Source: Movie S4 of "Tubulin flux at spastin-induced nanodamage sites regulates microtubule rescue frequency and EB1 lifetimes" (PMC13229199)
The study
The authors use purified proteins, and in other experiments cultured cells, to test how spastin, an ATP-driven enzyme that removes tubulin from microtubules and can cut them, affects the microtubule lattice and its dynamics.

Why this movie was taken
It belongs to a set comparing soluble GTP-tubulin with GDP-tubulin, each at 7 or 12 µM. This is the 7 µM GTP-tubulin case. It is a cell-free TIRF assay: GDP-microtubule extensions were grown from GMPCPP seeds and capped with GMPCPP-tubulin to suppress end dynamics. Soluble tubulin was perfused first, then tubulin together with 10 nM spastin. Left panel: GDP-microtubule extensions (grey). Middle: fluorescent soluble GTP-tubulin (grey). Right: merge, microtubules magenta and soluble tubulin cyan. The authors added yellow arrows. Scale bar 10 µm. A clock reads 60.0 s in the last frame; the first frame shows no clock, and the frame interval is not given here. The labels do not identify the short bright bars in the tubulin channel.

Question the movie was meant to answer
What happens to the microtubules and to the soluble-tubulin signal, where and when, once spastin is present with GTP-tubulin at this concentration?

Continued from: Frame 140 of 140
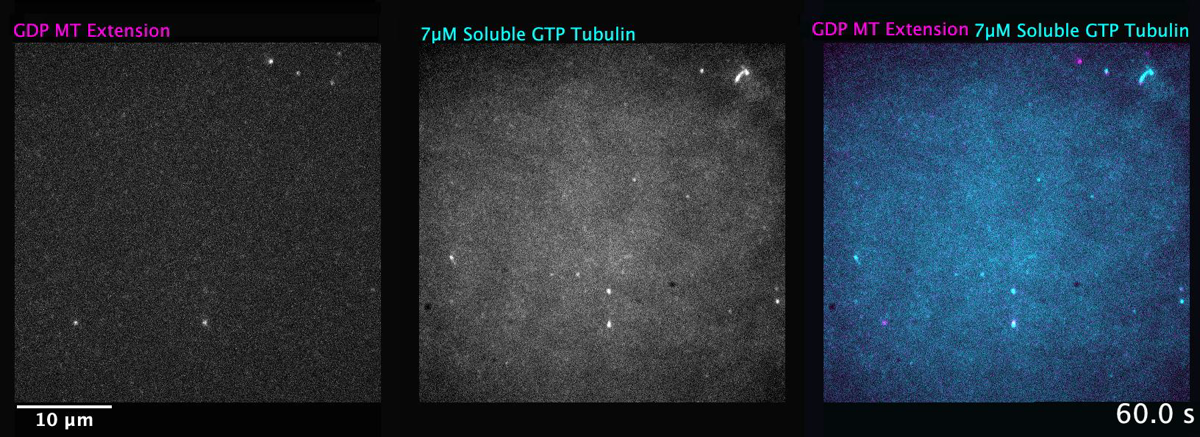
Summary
A GDP-microtubule persists while contacts between its tubulins hold and its GMPCPP caps suppress end loss. Without spastin, the capped extensions kept their length in 7 µM GTP-tubulin through a very short control. Spastin, known from other work to pull tubulin out of the wall, changed this within seconds. At 1 s the long curved extension kinked, and by 2.5-3.5 s it and its straight neighbour were cut. Soluble-tubulin spots had meanwhile appeared along several shafts. The tall extension went dim at a tubulin-bearing site from 5.5 s and had parted there by 8.5-9 s.

Breakage and tubulin accumulation then ran together. The surviving middle of the curved extension gained an almost continuous tubulin line by 18 s but lost its far segment at about 19.5-21 s. In what remained, old label fell to a little over half while soluble tubulin rose three- to fourfold by 26 s, more than bleaching explains. This streak of about 3 µm lasted to 36 s and split by 37 s. Two short pieces of the tall extension lasted longest, ending as almost pure soluble-tubulin label; one shrank to its anchor by 51 s and the other was still there at 60 s. No extension remained by then. New tubulin probably entered damaged lattice, but extraction, cutting and end loss outran refilling.

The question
The movie answers this partly. It clearly shows that with 10 nM spastin and 7 µM GTP-tubulin, capped GDP-microtubules break at internal sites from 1-6 s (frames 20-32), are mostly fragments by 18 s (frame 56), and are gone as extensions by 60 s (frame 140). Soluble tubulin accumulates as spots, then streaks, on surviving shafts (frames 32-92). Its signal on shafts rises about sixfold by 18 s while the haze rises by about a third. In the companion movie with 7 µM GDP-tubulin, shafts are also cut but gain almost no soluble label; with 12 µM GTP-tubulin the gain is larger and many tubulin-labelled fragments survive. Together with signal that moves with swinging fragments, this favours GTP-tubulin incorporation. Tubulin-bearing pieces are still lost here (frames 92-128). The movies do not prove incorporation over surface binding, separate disassembly from escape, or show whether tubulin delays severing in a given shaft; those need washout and many more filaments.

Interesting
1. Cut ends did not always collapse. The tall extension's parts held for seconds across a gap, the lower one thinning over 2-3 µm without vanishing, although uncapped GDP ends usually shrink fast. Incorporated GTP-tubulin, or spastin itself, might slow shrinkage. Confidence: moderate for the pause, low for the cause. Test: laser-cut shafts with and without spastin and soluble tubulin, comparing shrinkage at tubulin-rich and tubulin-poor sites.

2. Bending had two outcomes. The curved extension kinked at 0.5-1 s and broke there by 2.5 s, while the small central extension bent at 10.5-11 s and straightened by about 15 s as its tubulin spots joined. In laser-damaged microtubules most such bends break and about a fifth straighten, read as repair (PMC7280784). Confidence: moderate for the kink, low for repair, since a pivoting end could look straight. Test: follow many bends while tracking loss of old label and gain of new.

3. Seeds and seed-like bars were lost early, from about a dozen to four or five by 18 s, at least two leaving the compact cap-like spot beside them in place. Spastin may attack seed lattice or its junction with the extension, although GMPCPP seeds are expected to be more stable. Confidence: low to moderate, because detachment removes some and bars also arrive. Test: firmly anchored, verified GMPCPP seeds with active spastin, an ATPase-dead mutant, or no enzyme.

